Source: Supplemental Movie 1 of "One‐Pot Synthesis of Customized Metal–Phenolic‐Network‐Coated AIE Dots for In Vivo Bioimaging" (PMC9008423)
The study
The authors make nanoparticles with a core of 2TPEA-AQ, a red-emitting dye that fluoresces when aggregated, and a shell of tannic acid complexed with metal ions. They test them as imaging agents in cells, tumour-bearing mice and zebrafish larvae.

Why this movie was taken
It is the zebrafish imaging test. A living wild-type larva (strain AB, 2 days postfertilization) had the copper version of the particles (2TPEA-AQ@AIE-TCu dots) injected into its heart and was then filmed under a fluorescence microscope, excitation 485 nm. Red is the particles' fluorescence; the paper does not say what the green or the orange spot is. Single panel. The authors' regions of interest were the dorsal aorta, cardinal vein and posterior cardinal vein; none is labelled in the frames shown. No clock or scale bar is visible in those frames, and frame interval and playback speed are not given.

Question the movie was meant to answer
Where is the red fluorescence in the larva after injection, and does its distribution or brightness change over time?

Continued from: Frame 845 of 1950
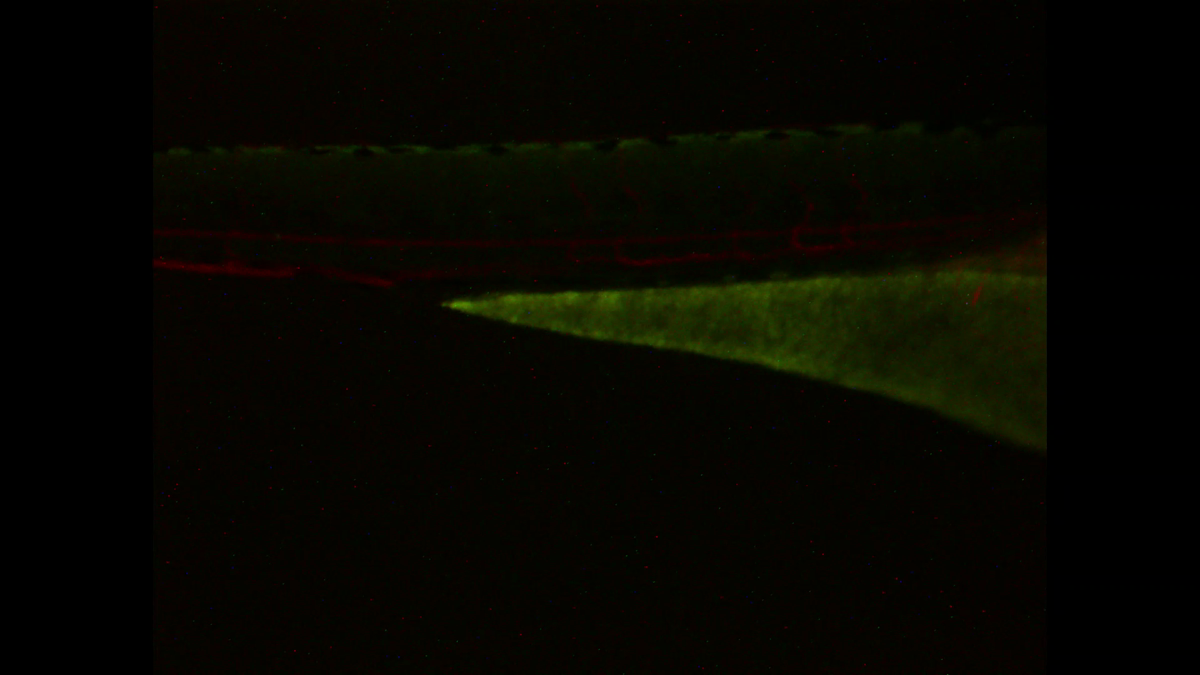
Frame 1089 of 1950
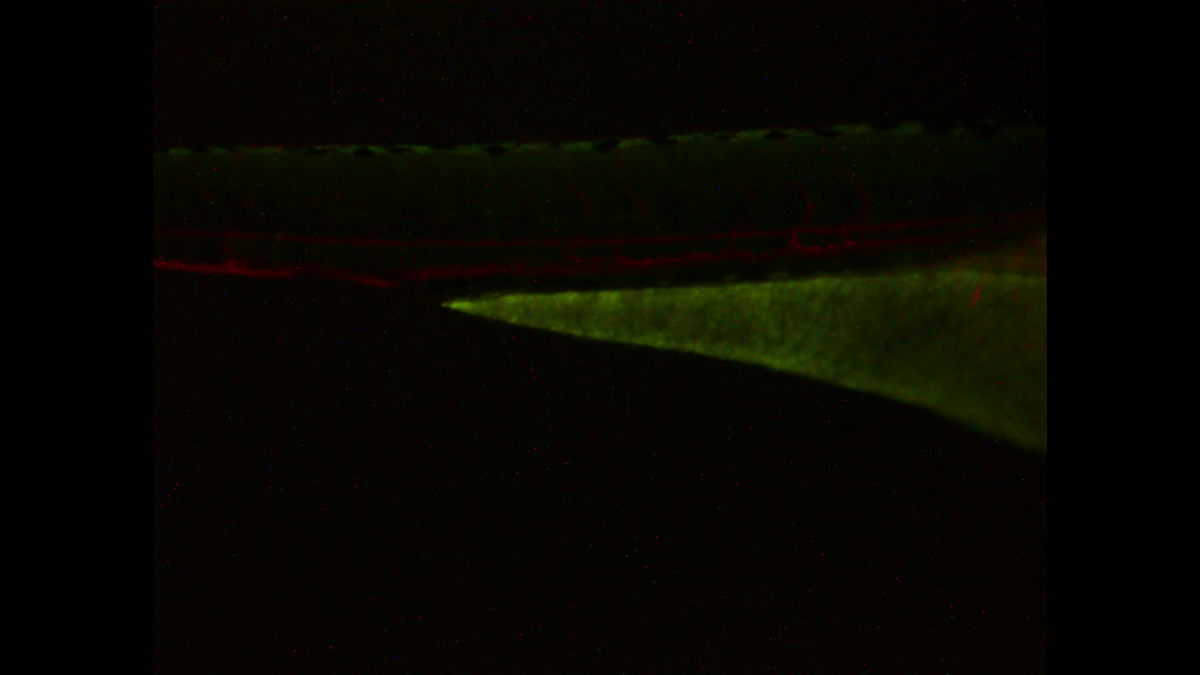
The leading edge of dot-bearing venous blood continues headward until it reaches and passes beneath the first hooks. The empty stretch seen since early in the movie fills in order, tailward part first, and was therefore mostly vein that this blood had not yet reached. In the aorta another dot-poor patch drifts tailward at about the earlier pace, so the two great vessels show opposite flow, as a working circuit should.

At the hooks, returning blood from the tail meets streams entering from intersegmental veins. The two run side by side, the hook streams along the vein's upper edge and the tail stream below, so the vein looks uneven. Such layering fits slow flow with little mixing and need not mean patchy deposits on the wall.

The aorta and intersegmental vessels dim a little, as expected if incoming blood carries fewer dots. In other zebrafish studies, scavenger endothelium of the caudal vein takes up nanoparticles (PMC9665412), so some dots may also be held here, but arrival of dot-rich blood explains the vein's gain first. No haze appears in the muscle.

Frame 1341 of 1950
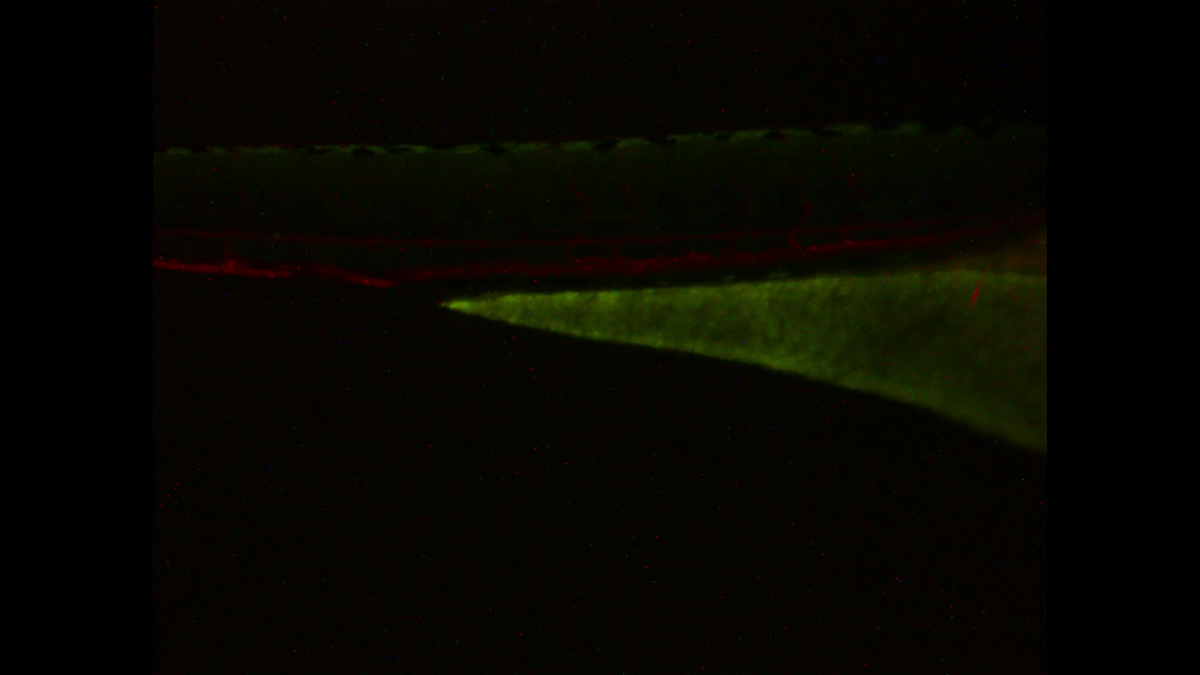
The circulation appears to be slowing while dot-bearing blood fills the posterior cardinal vein. A paired dark and bright mark drifts tailward along the aorta at about half the earlier pace, and a bright mark in the tail vein creeps headward more slowly still. A weakening heart or falling pressure could cause this, but the heart is out of view.

Between and headward of the hooks, the broken line along the vein's upper edge broadens into a band as signal spreads toward the lower side. This probably shows tail-derived blood filling the part of the vein beneath the narrow streams from the intersegmental veins. The headward hook's vertical limb fades while the vein it feeds brightens, because the vein also receives the dot-rich column from the tail. Dots held at the vein wall could add to the same picture, so the hook does not separate the two causes.

The aorta changes only slightly overall, dimming most toward the head. The vein nearer the tail has almost stopped gaining, and its short gap near the yolk extension persists. No haze spreads through the muscle.

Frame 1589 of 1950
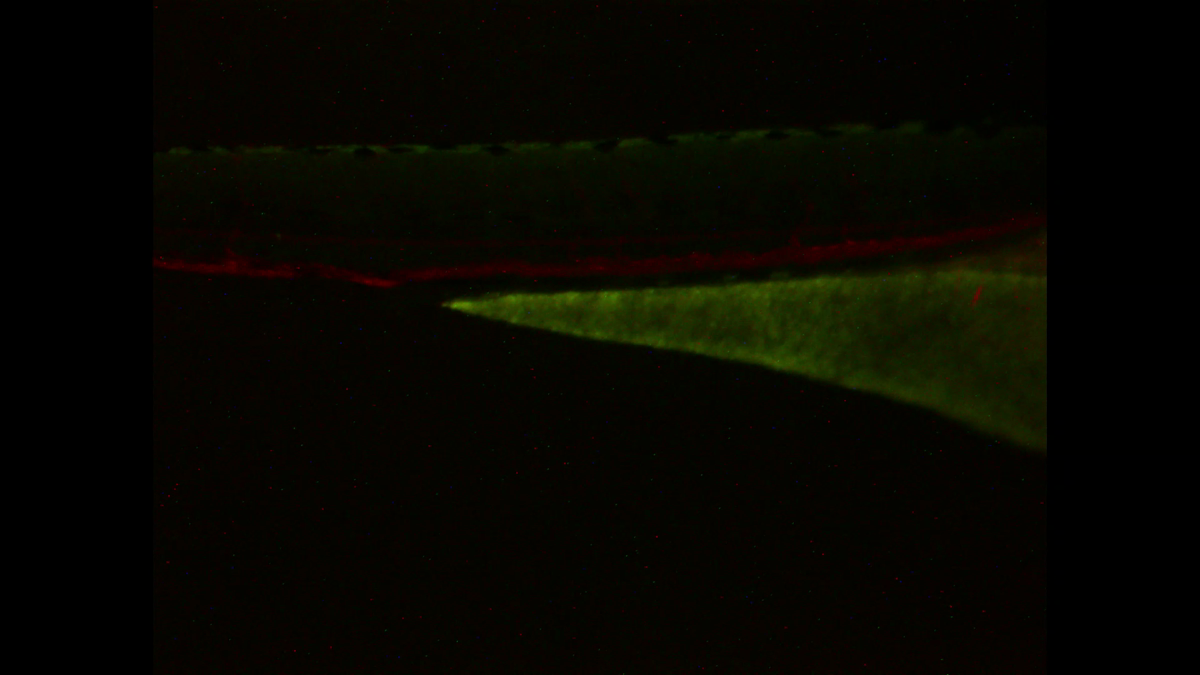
The dot-rich column shifts headward within the venous return. The vein near the tail passes its peak and loses about a tenth of its signal, while the stretch toward the head gains about a quarter and fills from its upper edge across most of its width. Blood moving on would give this pattern; permanent capture should not dim the tail stretch, although fading dye there could. The broad, even signal looks more like a filled lumen than a lined wall, but this flat view cannot exclude wall uptake.

Flow is still detectable early on, when a bright mark creeps headward in the tail vein. No mark can be followed reliably later, so whether blood keeps moving is uncertain. The aorta loses about a third of its remaining signal, and the intersegmental vessels and the headward hook's vertical limb fade further, as dot-poor blood replaces the first load.

The vein is now a nearly continuous band to the headward edge of view, with a narrow dim notch remaining near the yolk extension, perhaps under pigment. The short streak over the yolk stays bright while the arteries fade, so it may be trapped dots or a slow surface vein. The muscle shows no haze.

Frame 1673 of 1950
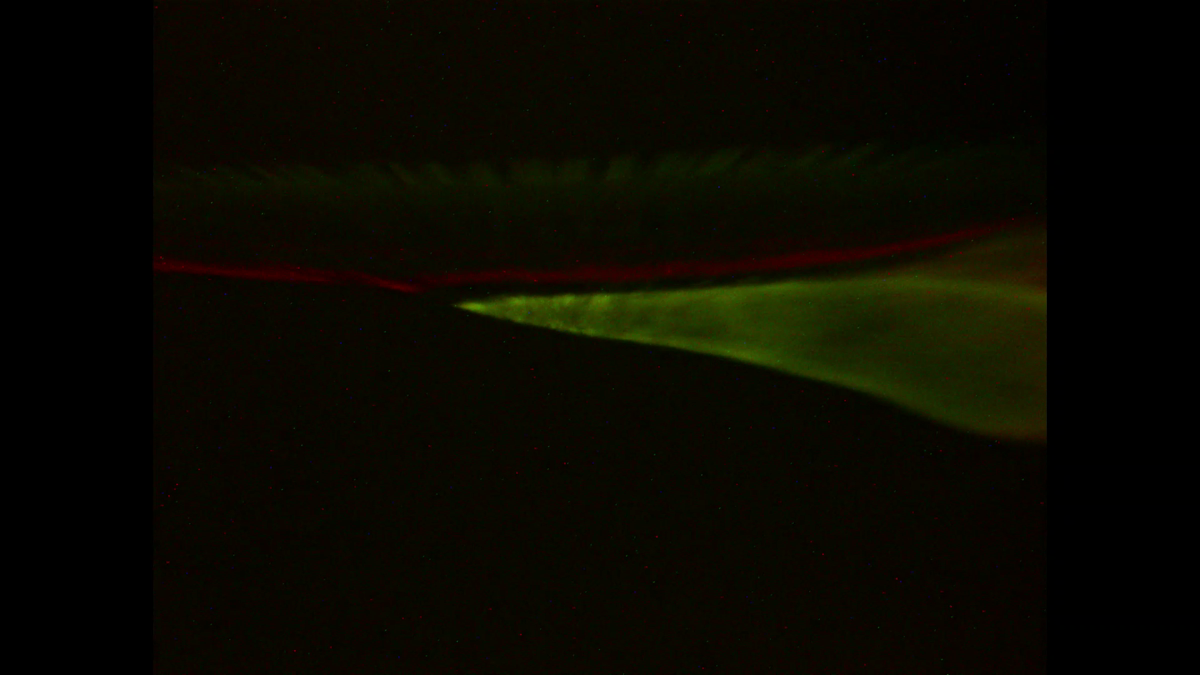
The dots stay in the posterior cardinal vein, and nothing shows a new redistribution. For nearly the whole interval the vein keeps its outline and almost its full brightness, the aorta stays faint and the muscle stays clear. No moving mark is clear in either vessel, so blood may be nearly stationary or simply too evenly labelled to show motion. The steady venous signal could be slow blood, dots at the wall, or both.

The abrupt change at the end is probably smear from a magnification change, not physiology. The back and yolk tip draw inward together, and the dorsal edge fans into streaks around a point near the mid-trunk, which neither a twitch nor blood flow would produce.

The vein's smoother look therefore does not mean that separate streams have mixed. The faint aorta, the hook and the short yolk streak need not have cleared, since their weak light is now spread out. A faint tint at the yolk's headward edge may come from remaining anterior signal entering the wider view, but it is too blurred to place in a vessel.

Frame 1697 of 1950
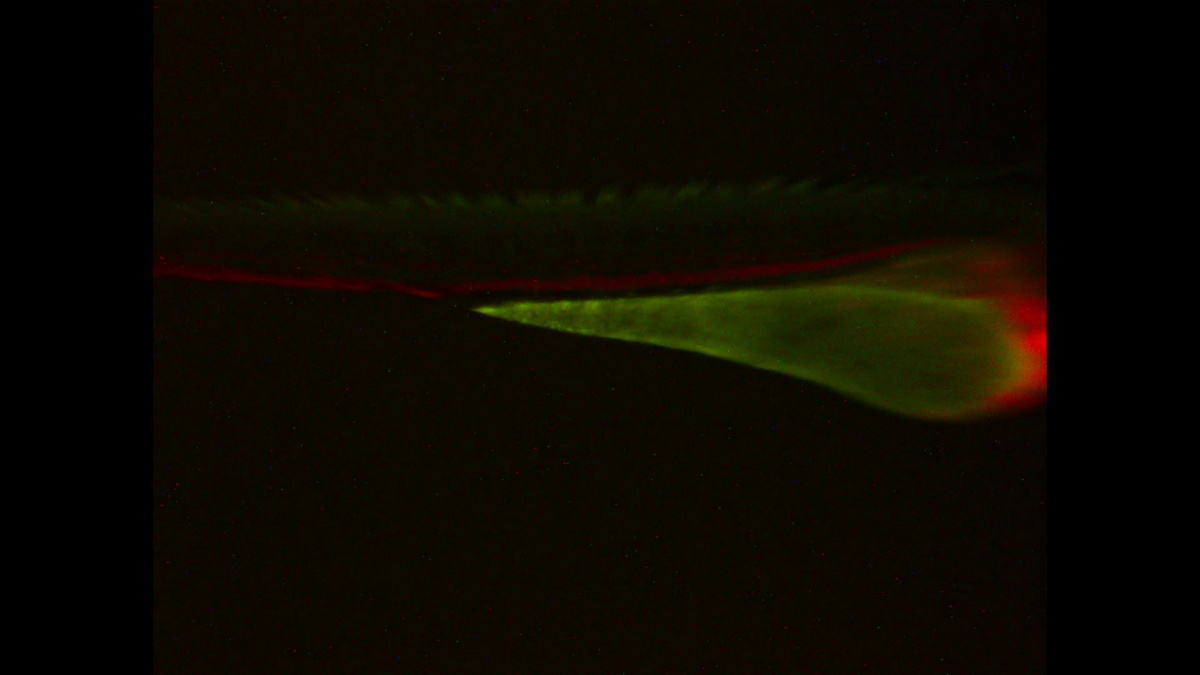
A large store of dots remains at the front of the yolk, outside the stretch followed through most of the movie. It comes into view because magnification falls in steps while the yolk, trunk and vein shrink together, so the dots have not surged there. The signal lies where the anterior pool lay at the start, supporting the last note's guess about the tint at the yolk's headward edge.

Its persistence does not by itself show that dots are held in place. This is the downstream end of the venous return, so slow blood could keep it filled after the aorta has faded. Dots leaked around the heart or yolk at injection, or captured along the common cardinal vein, would also remain. The posterior cardinal vein still holds its dots, but not necessarily most of those in the larva. The haze between vein and yolk may be defocused light from the pool.

The oblique marks along the back persist in steady views, so they are probably melanophores and segment edges rather than smear, as the last note said.

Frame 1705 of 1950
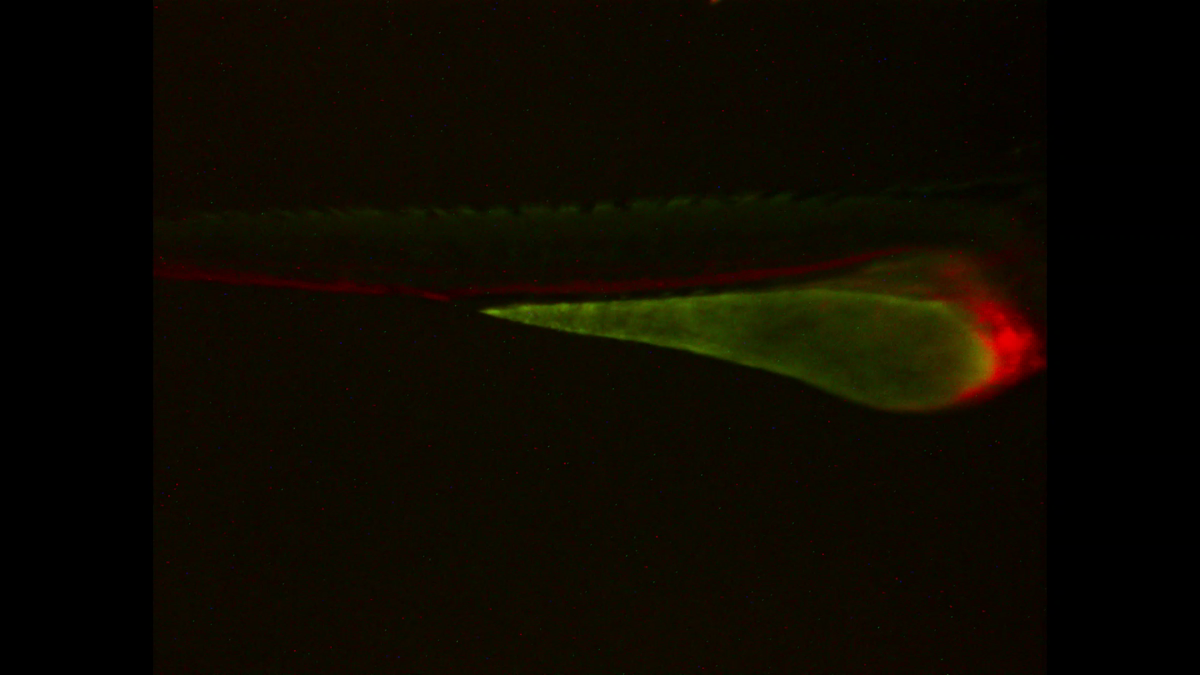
The dots at the front of the yolk form a patchy crescent, which is uncovered as magnification falls further rather than newly filled. The whole larva shrinks together, so the pool has not moved or grown. Its brightest knot lies just ahead of the yolk. One limb curves beneath the yolk front, and a fainter one rises toward the headward end of the posterior cardinal vein.

That arc follows the expected course of the common cardinal vein, which carries this blood across the yolk to the heart. The upstream vein is full of dots while the aorta is faint, so slow venous blood collecting before the heart could explain the crescent. Dots at the vein wall or injected material around the heart remain possible. The uneven texture cannot choose between them, since pigment and smear also break up the signal. Heartbeat remains unresolved.

The haze above the yolk now shows its own outline and faint streaks, so it is probably partly tissue autofluorescence, not only the defocused pool light suggested earlier.

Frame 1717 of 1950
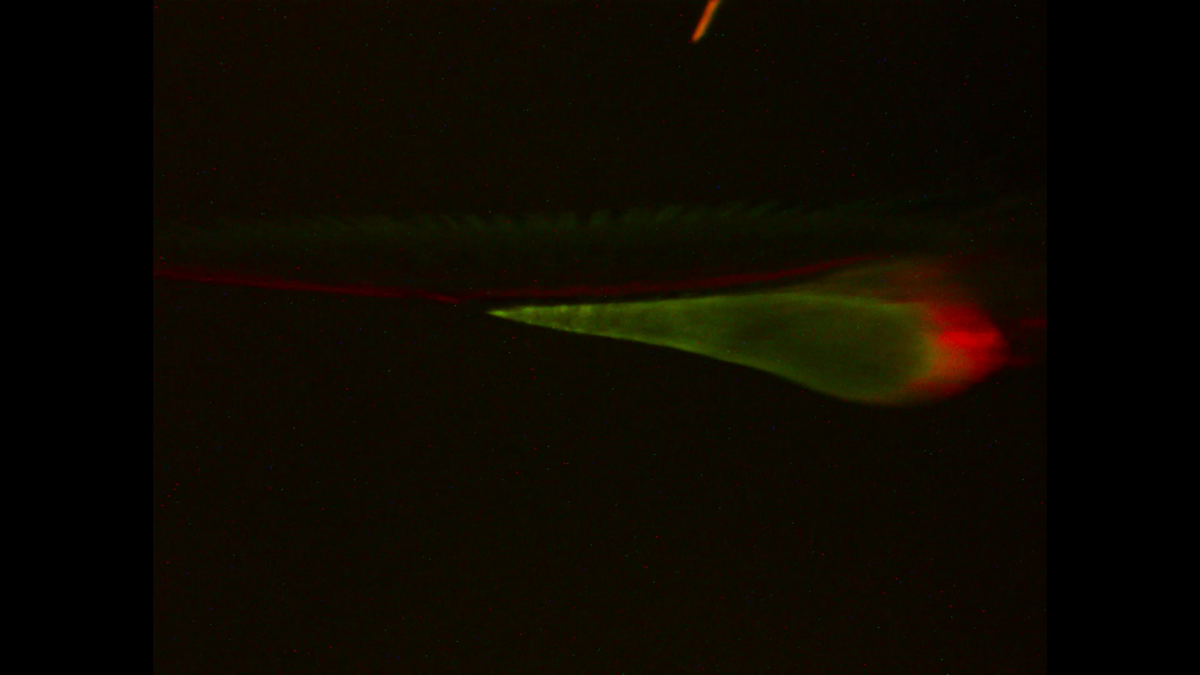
The dots show no real redistribution here. The crescent at the yolk front keeps its patchy texture and brightness until the end, when the yolk, trunk and crescent contract together as magnification falls again. The crescent's bright knot and limbs then blur into streaks along the body axis, and an object outside the larva streaks too, so neither heartbeat nor dispersal into the pericardial space is needed to explain the change. The posterior cardinal vein stays narrow because it runs nearly along the direction of smear, while the back, already faint, softens.

The wider view now shows that the main store ends a short way ahead of the yolk. Beyond it lie only two faint streaks of dot signal, perhaps from the heart or head vessels, although smear from the crescent's tip could contribute. If real, they would suggest that little dot signal lies just headward of the store, but a sharp view is needed to place them.

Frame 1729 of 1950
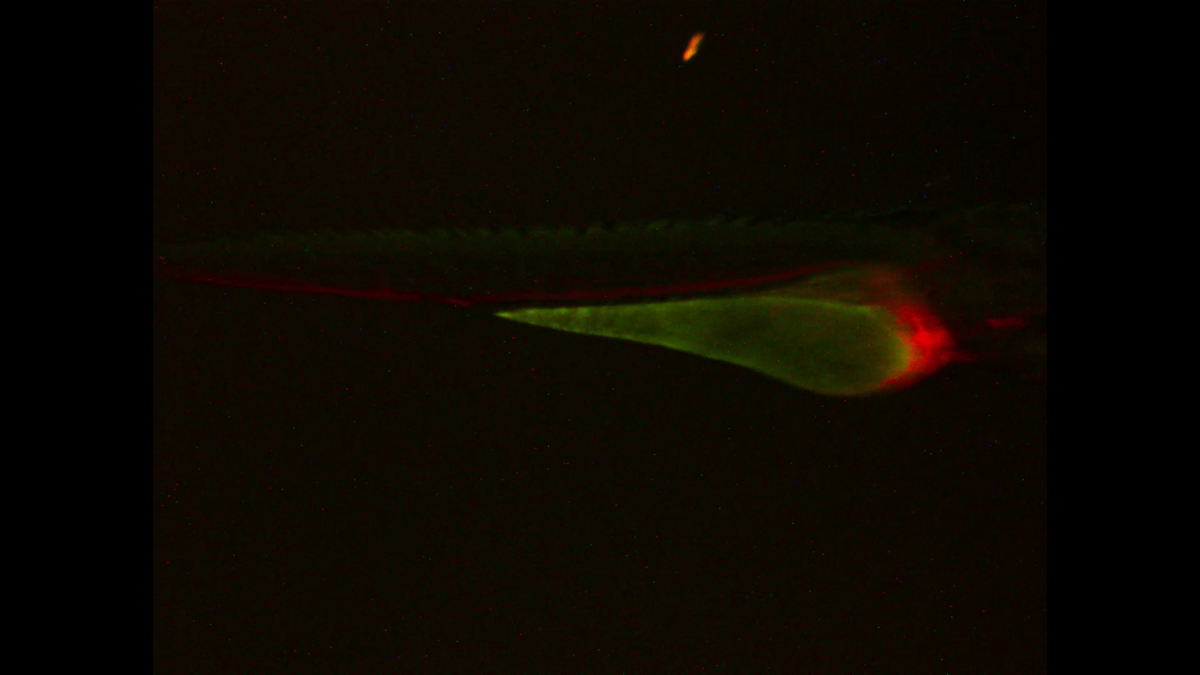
The main store of dots stays at the yolk front. It regains its patchy, knotted crescent as the smear clears, so the last blur was not dispersal into the pericardial space. The larva shrinks as a whole while magnification falls, so the apparent tailward retreat of the crescent is not movement of dots.

Of the two streaks ahead of the store, the upper is now a separate short patch with a dark gap behind it. It lies where the small headward spot lay in the first frames, so it is probably the same deposit or vessel, not newly arrived dots. The lower is a thin extension of the crescent's tip, perhaps leading toward the heart. The bright rounded lobe that stood there at the start is not evident, which would fit a heart chamber now carrying few dots.

A faint trace also continues headward past where the crescent's upper limb approaches the posterior cardinal vein. The anterior cardinal vein joins there to form the common cardinal vein, so this may be that vessel. It supports the venous reading of the crescent without excluding leaked dots. Heartbeat remains unresolved.

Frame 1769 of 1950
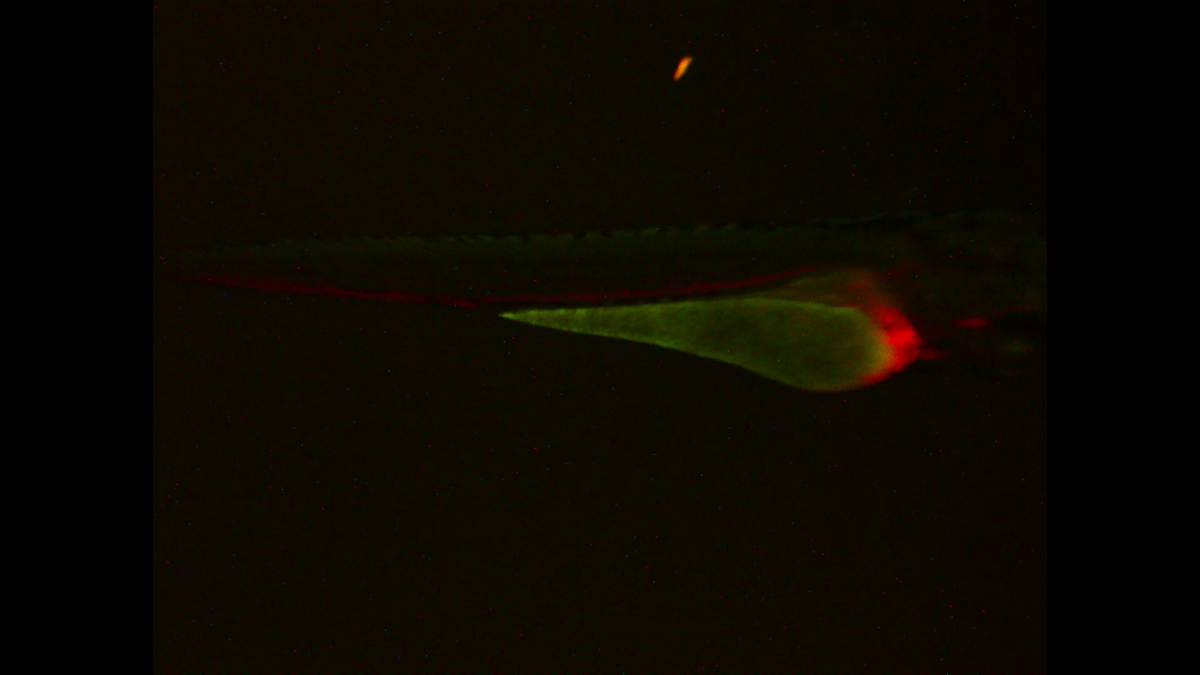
The larva's arterial blood probably now carries few dots, while the main store at the yolk front holds steady. When the view is sharp early in this interval, the crescent shows crisp dark gaps that are probably the light-blocking melanophores suggested early on. Some of its patchiness therefore need not be clumping or uneven uptake. The posterior cardinal vein is a clear band from tail to yolk front with almost no aorta above it, the reverse of the first frames.

The head's dark rounded structure, probably the eye, is now in view. The heart should lie between it and the yolk, yet no filled, rounded chamber is evident, only a small forked projection just ahead of the crescent where the lobes stood at the start. The sharp view is at nearly the starting magnification, so the lost lobes probably mean that the chambers now hold far fewer dots, which fits the aorta's fading.

The compact spot behind the eye has been present since the start. A thin line of dots runs from it over the eye's upper edge, so it probably lies in or beside a head vessel. The final softening is another magnification change, not dispersal. Heartbeat remains unresolved.

